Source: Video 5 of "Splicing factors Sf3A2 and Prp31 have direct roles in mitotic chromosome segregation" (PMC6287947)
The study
The authors ask whether two pre-mRNA splicing factors, Sf3A2 and Prp31, have any role in mitosis separate from splicing. They use RNAi in cultured cells and larval brains, and antibody injection into living early Drosophila embryos.

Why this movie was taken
It is one of the acute inhibition tests. A syncytial embryo (injected at about cycle 10-11) received affinity-purified antibody against Sf3A2; other embryos received anti-Prp31 or a control injection. Unless otherwise stated, filming began no more than 30 s after injection; here it starts before nuclear envelope breakdown. The embryo expresses histone-RFP (chromosomes) and tubulin-GFP (microtubules). Three panels show the same field: left, merge with histone red and tubulin green; middle, histone alone in grey; right, tubulin alone in grey (panels are unlabelled; assignment is from the colours). Spinning-disk maximum projections of five slices, at 22 °C. The text implies about 4 s between time points. The printed clock runs from 0 to 448 s. Scale bar 10 µm.

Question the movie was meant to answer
What do the spindles and chromosomes do, and when, in an embryo injected with antibody against Sf3A2?

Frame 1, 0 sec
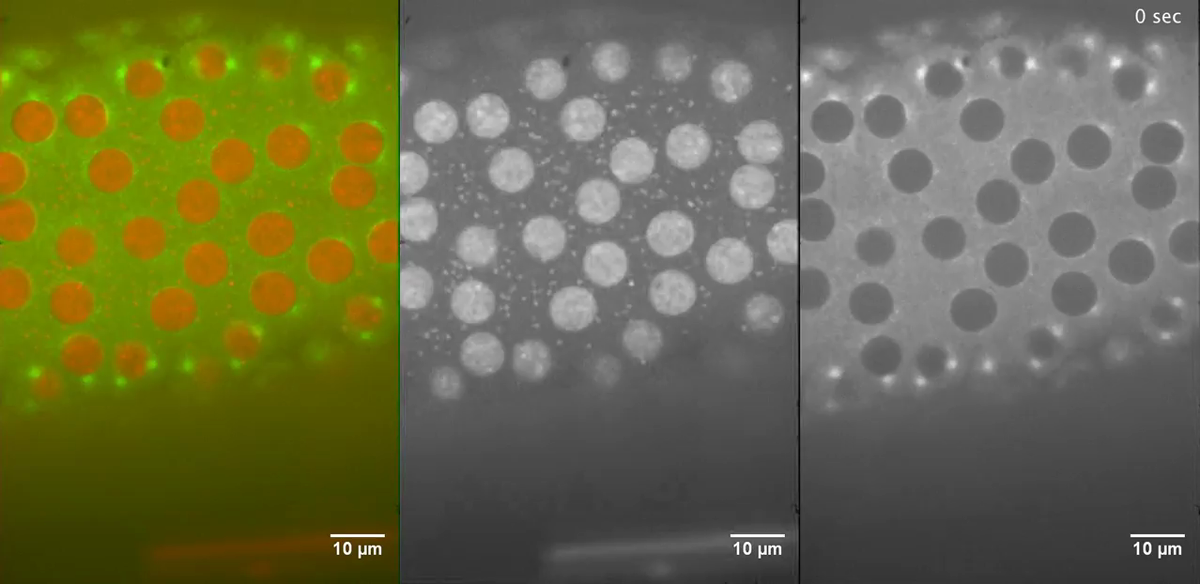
This is a syncytial Drosophila embryo, in which nuclei share one cytoplasm and divide nearly synchronously beneath the surface every 10 minutes or so. Maternal stores drive these cycles, with little zygotic transcription, so a defect within minutes of antibody injection is hard to blame on failed splicing of new transcripts. Normally, two centrosomes flank each nucleus. When the envelope opens, their microtubules, together with microtubules formed around chromatin, build a spindle that captures kinetochores, aligns the chromosomes and separates the sisters. The test is whether Sf3A2 is needed directly for this. IgG is too large to diffuse through nuclear pores, so it probably meets most nuclear Sf3A2 only once the envelope becomes permeable.

The nuclei are still before that point: each excludes tubulin as a sharply bounded round area, and histone-RFP fills it with mottled chromatin, probably late interphase or early prophase, with no resolved chromosomes. No spindles exist. Centrosomal asters are bright beside nuclei along the embryo's curved margins but faint over central ones, probably because the focal plane passes below the apical centrosomes there. The small cytoplasmic histone dots are probably histone stored on lipid droplets, known from other work. No effect of the antibody can be judged yet.

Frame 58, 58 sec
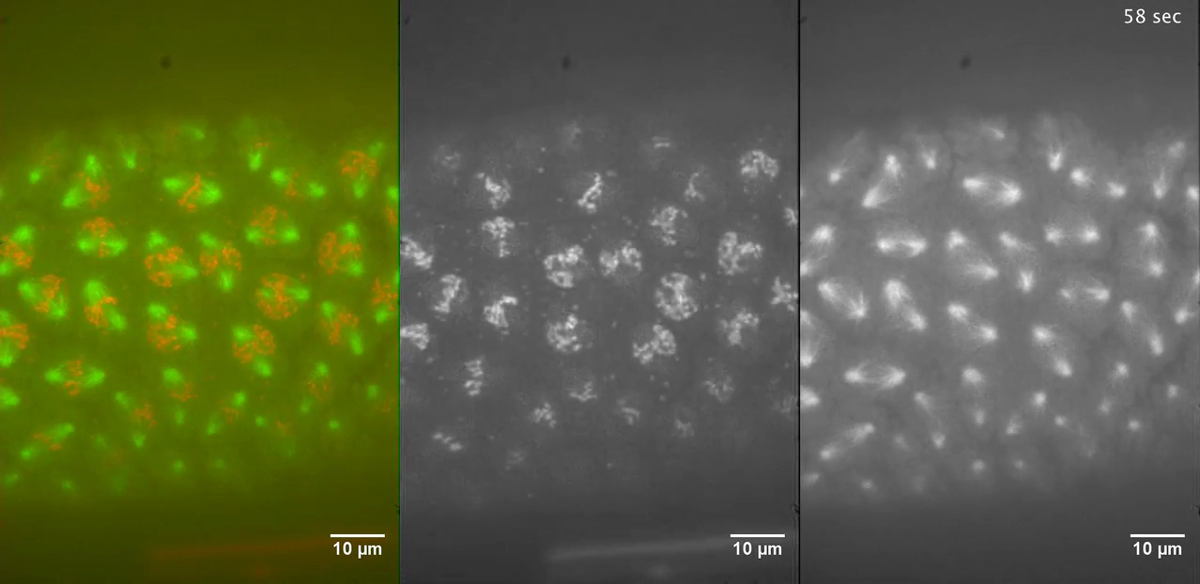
The nuclei have gone through prophase, and their envelopes have become permeable, letting spindles assemble within seconds. Histone-RFP first resolves into condensing threads by about 28-38 s, while most nuclei still exclude tubulin. That exclusion weakens at 38 s, earlier near the embryo's margins than in the center, and is essentially gone by 48 s. In fly embryos the envelope is known to open mainly near the centrosomes and otherwise partly persist, so antibody can probably now reach nuclear Sf3A2.

By 58 s the centrosomes, now clearly paired around nuclei after a shift in focus, have sent microtubule bundles inward, and many nuclei have bipolar spindles. Microtubules are probably engaging kinetochores: chromosomes gather into irregular clumps between the poles, though some central sets still keep the rounded nuclear outline. Scattered chromosomes are expected in prometaphase, so this is not yet a defect. Any block to centrosome separation or initial bipolar assembly is unlikely; the next test is whether these chromosomes align.

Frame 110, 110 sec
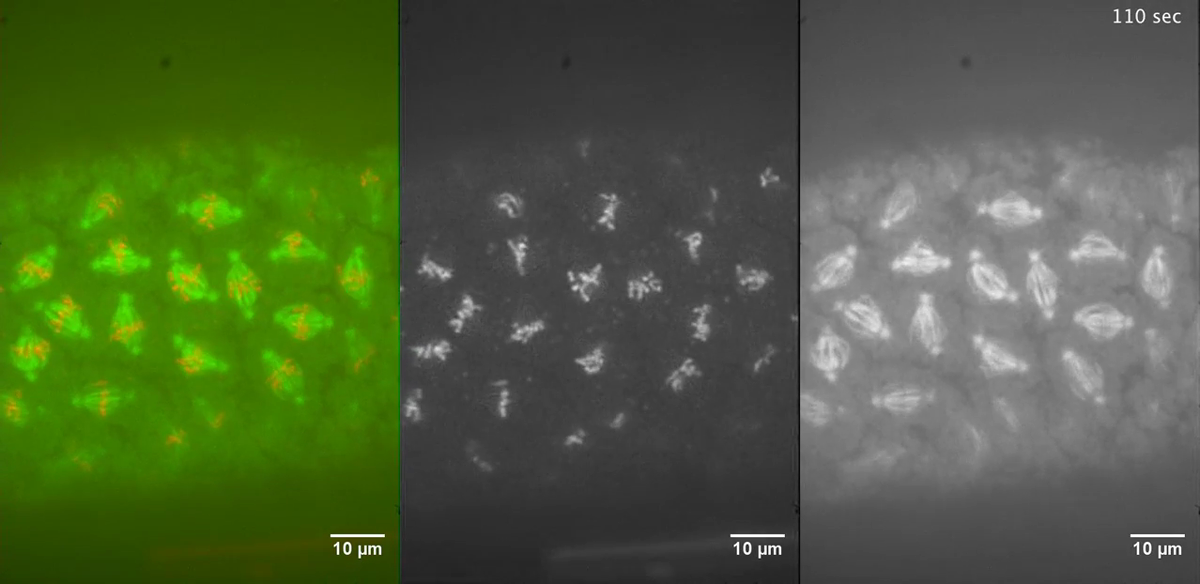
The spindles have gathered their chromosomes quickly, but have not yet aligned them into tight plates. Between 58 and about 75-84 s, the central sets lose their rounded nuclear outline and are drawn into clumps between the poles, probably by kinetochore capture and pushing on the arms. At 110 s many sets remain ragged, with arms or whole chromosomes off the equator, though a few form narrower bands.

The spindles stay bipolar and keep a length of about 11 µm while their microtubules reorganize. Dense polar tufts give way to fusiform spindles with a few distinct longitudinal bundles separated by gaps, and centrosomes remain as small knobs at the poles. The bundles are probably kinetochore fibers plus interpolar microtubules; the gaps could reflect sparse microtubules or simply sharper focus.

Only about a minute has passed since the envelopes opened. In a mock-injected embryo from the same study, the chromosomes are just as loosely gathered at this stage, spread along the spindle by about 0.9 µm (standard deviation) against 0.8-0.9 µm here. The raggedness is therefore normal so far and gives no evidence of weak kinetochore attachment. No sisters have separated.

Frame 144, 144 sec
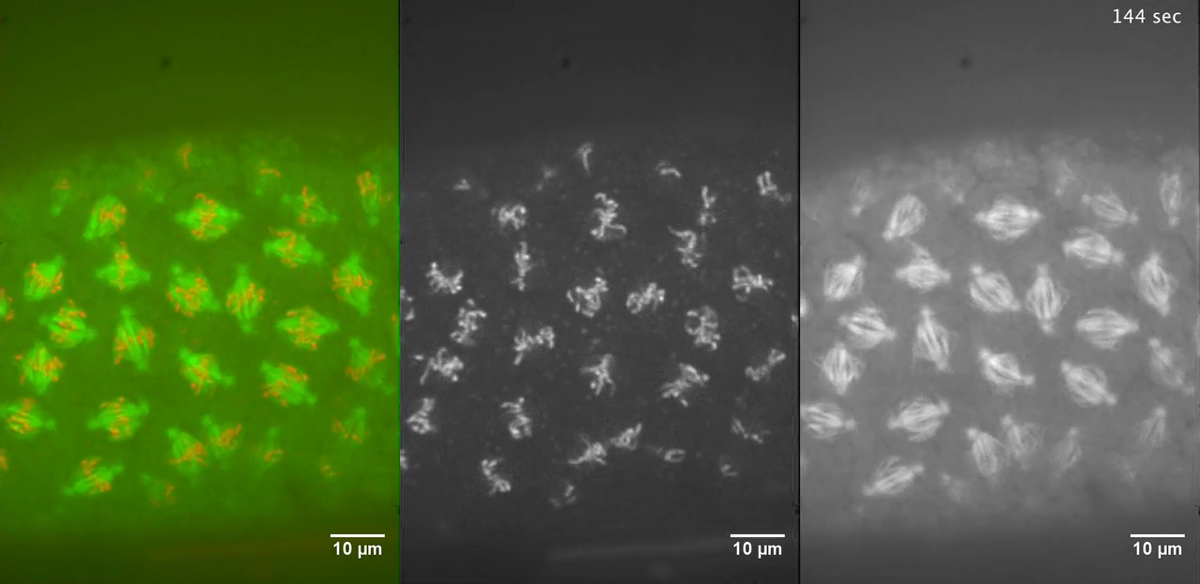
The spindles are still gathering chromosomes in a prometaphase-like state: they stay bipolar at roughly constant length, but no tight plates form. Most chromosome sets keep arms and clumps spread toward the poles. The focus shifts abruptly just before 138 s, revealing more spindles and fuller chromosome sets, so their apparent widening is not a sudden scattering, and some bands that looked narrow at 110 s were probably partial views.

Gaps between the longitudinal microtubule bundles persist in this fuller view, and wispy fibers bow out along many spindle flanks. Spindles of a mock-injected embryo from the same study are more evenly filled and lengthen from about 13 to 15 µm over the comparable minute, whereas these stay near 11 µm. That may mean weaker bundling or outward force, but the mock embryo has fewer nuclei in the field, so it is probably at an earlier cycle with larger spindles.

About 95 seconds after the envelopes opened, the mock-injected chromosomes are not in tight plates either, so an alignment defect is not yet shown. No sisters have visibly separated, as expected at this time.

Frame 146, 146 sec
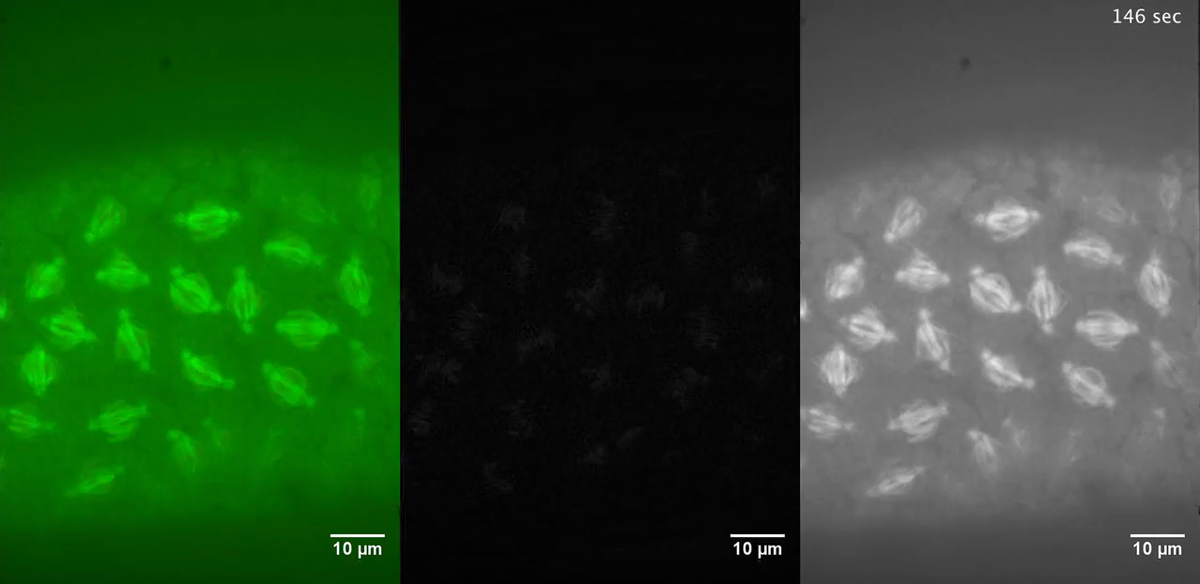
The spindles are still in the same prometaphase-like state: over these two seconds they keep their bipolar shape, length and orientation, with the same polar knobs, and none elongates as it would in anaphase.

The near-complete loss of histone-RFP signal is almost certainly a missed exposure, not a chromosome event. It fades in every nucleus at once, while nucleosomal histone cannot leave condensed chromosomes that fast, and the tubulin-GFP spindles are undisturbed. Chromosome alignment therefore cannot be judged here.

The longitudinal microtubule bundles and the gaps between them stand out more sharply, while spindles near the embryo's margins fade, which points to a small focus change, not remodeling. Still, the bundles persist in this slightly different view, so the spindles probably do contain a few discrete thick bundles. Whether these are stable kinetochore fibers, or mostly interpolar microtubules with poor kinetochore attachment, remains open.

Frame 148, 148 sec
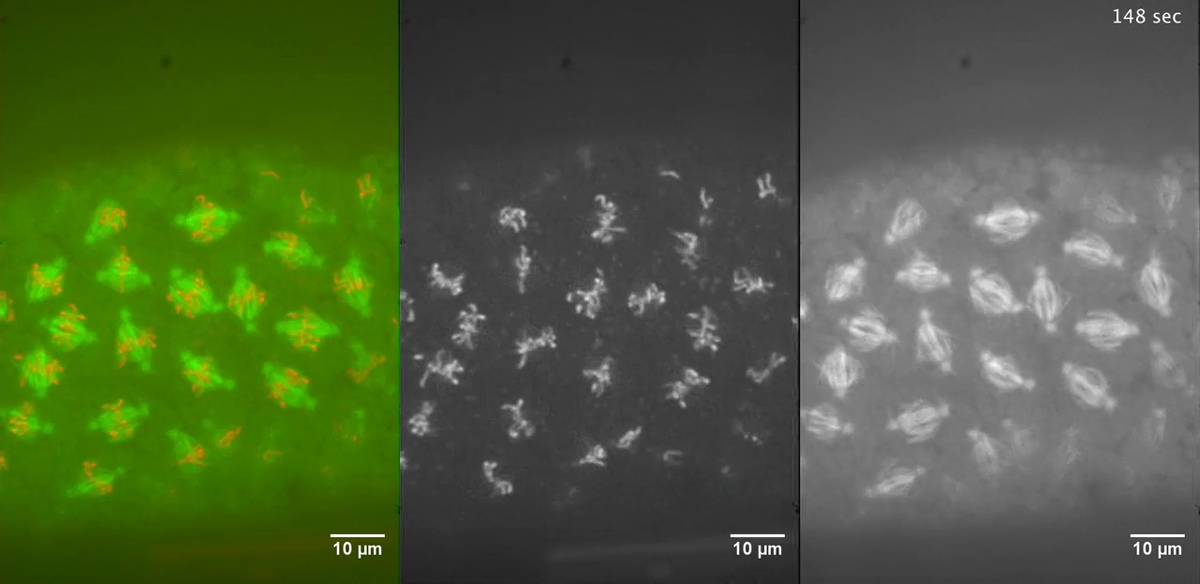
The chromosomes are still condensed and gathered loosely within bipolar spindles, so the nuclei remain in the prometaphase-like state. Histone-RFP returns in every set at once, in the same places, while the spindles keep their length and bundles. This confirms that the loss at 146 s was a missed exposure.

The sharper view adds some detail on alignment. Many sets form a rough column across the spindle's middle, with individual rods projecting toward the poles, and one is a narrow band; others are open clusters with gaps. The chromosomes are therefore biased toward the equator rather than randomly scattered, so some centering force is probably acting, through partial kinetochore attachment or pushing on the arms. Projecting arms alone can be normal if the centromeres lie at the equator, but without a kinetochore marker these cannot be told from misplaced whole chromosomes. No set has split into two opposed groups, so anaphase has not visibly begun.

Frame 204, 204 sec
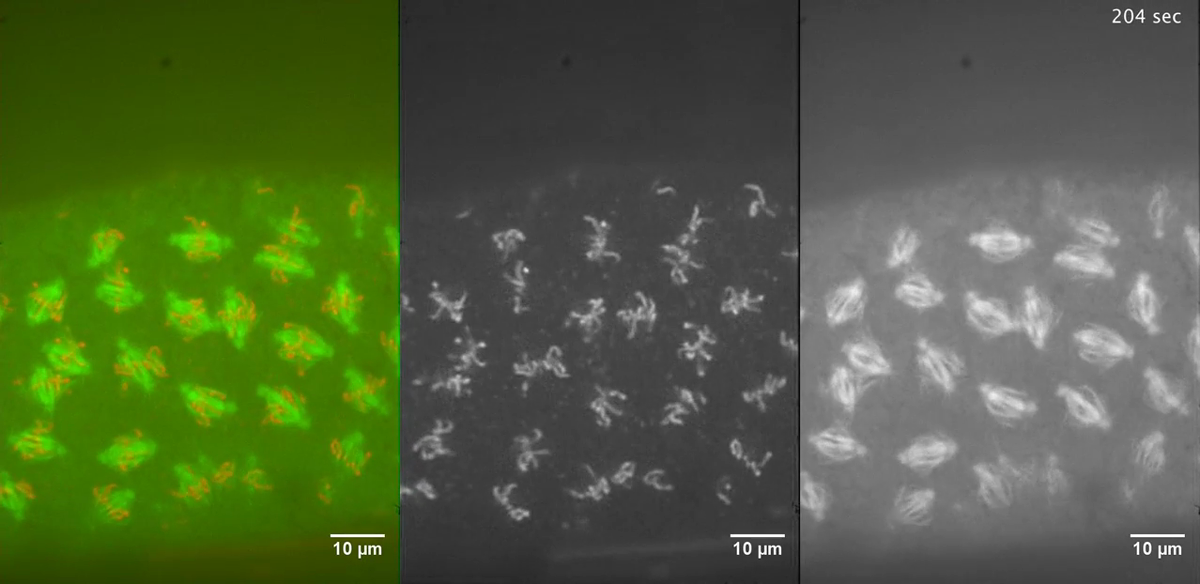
The chromosomes are becoming more scattered along the spindles instead of tightening, about 155 seconds after envelope opening. Their spread along the spindle axis grows gradually from about 1.0 µm at 148 s to 1.3 µm, while in a mock-injected embryo from the same study it stays near 0.9 µm at the comparable time. This is the first clear departure from the mock. Individual rods become easier to tell apart, and many lie along the spindle's flanks, with arms or bright-tipped ends projecting beyond the microtubules. Pushing on arms with too little kinetochore-based centering would probably produce this, though kinetochores are not marked.

The spindles stay bipolar with thick longitudinal bundles and keep their length of about 11 µm; some look plumper, with less distinct polar knobs, perhaps from centrosomes leaving focus. A few neighboring spindles drift close together, perhaps through weaker aster-based spacing, although the whole field also shifts.

No sisters separate and no spindle elongates. That does not yet show an arrest, because the mock-injected nuclei also wait until about 170 seconds after opening before anaphase. The defect so far is in chromosome arrangement, not in timing.

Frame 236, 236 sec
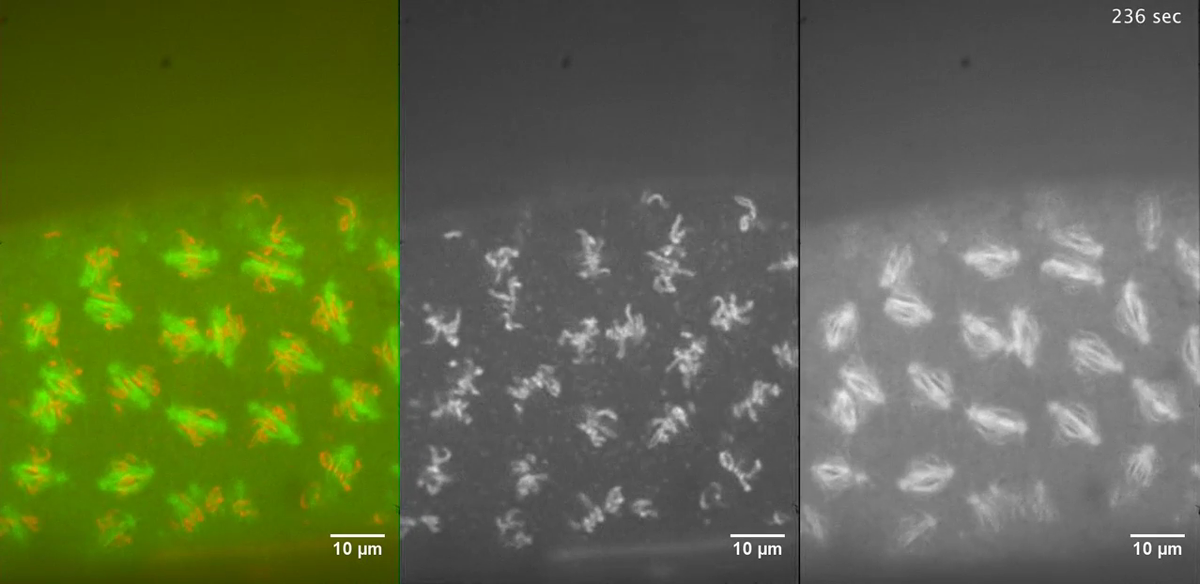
The spindles have settled into a near-steady state without aligning their chromosomes, now about 190 seconds after envelope opening. Most chromosome sets can be followed through these 32 seconds with the same rods projecting in roughly the same directions, and their spread along the spindle stays near 1.3 µm. Small changes in arm position and a slight focus shift account for most differences, and no set progressively tightens into a plate. This near-stasis suggests that the forces on the chromosomes are roughly balanced or weak, rather than alignment being merely slow. Too few productive kinetochore attachments would probably give this result.

The spindles keep their bipolar shape, length and thick bundles, so they are neither collapsing nor elongating. Close neighbors stay close but distinct.

No sisters separate anywhere in the field. In a mock-injected embryo from the same study, anaphase begins about 170 seconds after opening and sisters are moving apart by 190 seconds, so this embryo is now somewhat late. A checkpoint delay would explain that, but the difference is only some tens of seconds, and the mock embryo has fewer nuclei in the field, probably at an earlier cycle when mitosis may be shorter.

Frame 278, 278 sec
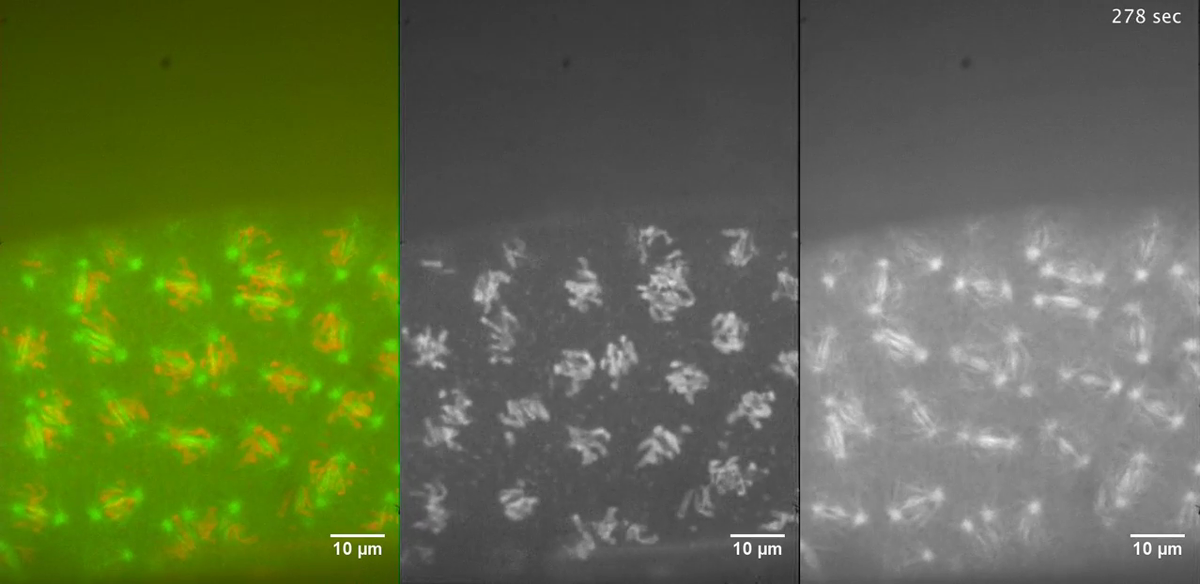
The chromosomes now turn lengthwise along their spindles, probably the start of an anaphase that does not separate the sisters. From about 244 s, some 200 seconds after envelope opening, rods that pointed in many directions swing roughly parallel to the pole-to-pole axis, and many sets come to show side-by-side bars. By 278 s the sets have lengthened along the axis, from a spread of about 1.3 to 1.75 µm, and narrowed across it, from about 1.9 to 1.5 µm. In a mock-injected embryo from the same study, anaphase opens in the same way about 170 seconds after envelope opening, but there the chromatin stretches well past this within 15 seconds. Here no set opens into two groups.

The spindles begin to come apart at the same time. Tubulin-GFP between the poles, relative to the cytoplasm, falls to about half by 278 s, often leaving one or two bundles, while compact centrosomes with short astral microtubules become distinct at most poles. Cytoplasmic histone dots stay about as numerous, so a focus change alone is unlikely to explain this. Pole spacing stays near 9 µm, without anaphase elongation.

Together the changes suggest that the cell-cycle machinery has triggered anaphase and falling Cdk1 activity while the chromosomes are too poorly attached to be parted. Whether the sisters have let go of each other cannot be resolved.

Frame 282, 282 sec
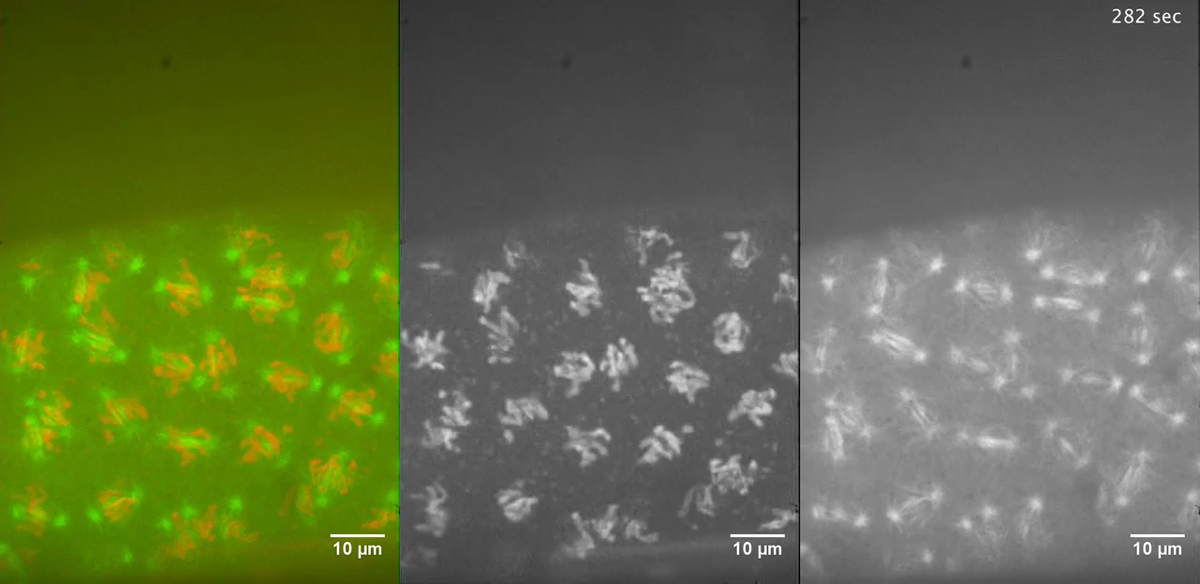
The chromosomes stay stretched along the spindle axis but do not part over these four seconds, about 235 seconds after envelope opening. The same parallel rods project from each set, and the centrosomes keep their spacing. Histone-RFP dims briefly in every set at once at 280 s and then recovers, which is an exposure fluctuation rather than decondensation.

Four seconds is short: in the mock-injected embryo from the same study, chromatin spreads along the spindle by about 0.1 µm per second in early anaphase, so even normal movement would be hard to see. More telling is that the axial spread has stopped growing at about 1.75 µm, and that no set has two opposed groups and no spindle has lengthened. The poleward part of anaphase is therefore not following the turning of the rods.

The bundles between the poles lose a little more tubulin-GFP while the asters remain distinct, continuing the gradual spindle disassembly.

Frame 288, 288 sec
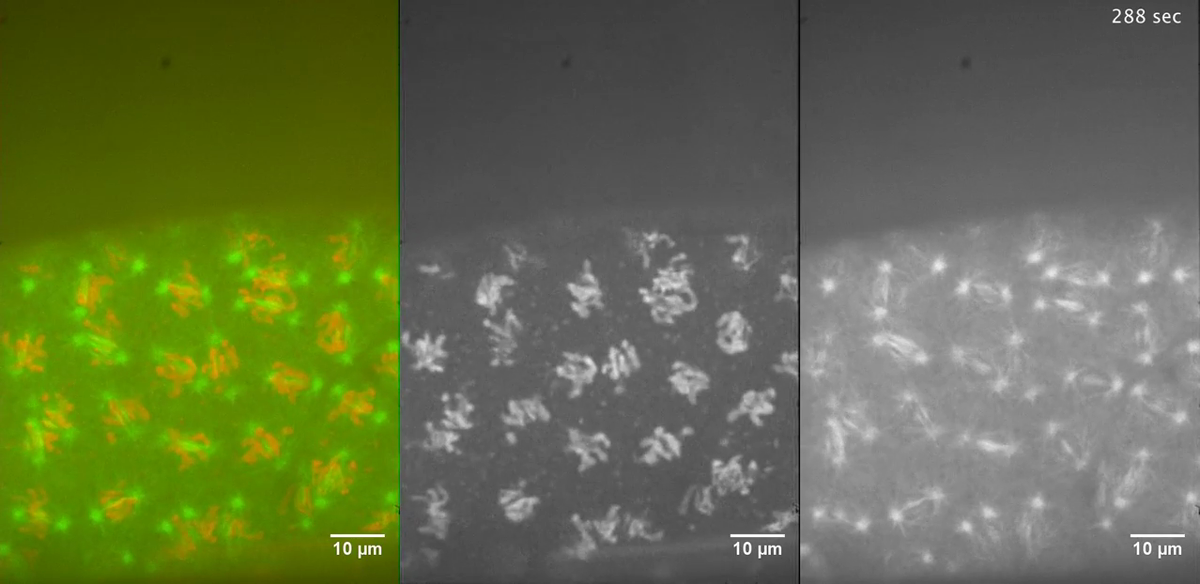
The spindles are still losing microtubules around chromosomes that have turned lengthwise but not separated, now about 240 seconds after envelope opening. Tubulin-GFP between the poles drops further, to little more than a third of its level at 236 s, while the asters hold. The loss is gradual and shared by most spindles, and the chromosomes stay in focus, so it is probably real disassembly rather than focus drift.

Individual rods keep their places and directions in nearly every set. Even small, compact chromatin bodies lying just outside two of the sets stay where they were. These could be the tiny fourth chromosomes or arm ends seen end-on; if they are whole chromosomes, their failure to move inward would fit weak kinetochore-based centering, but six seconds is too short to show that.

The centrosomes stay about 9 µm apart, so the spindles are neither elongating nor collapsing. Spindle loss without chromosome movement fits a mitotic exit in which forces fail to reach the kinetochores better than a sustained checkpoint arrest, which should keep spindles intact.

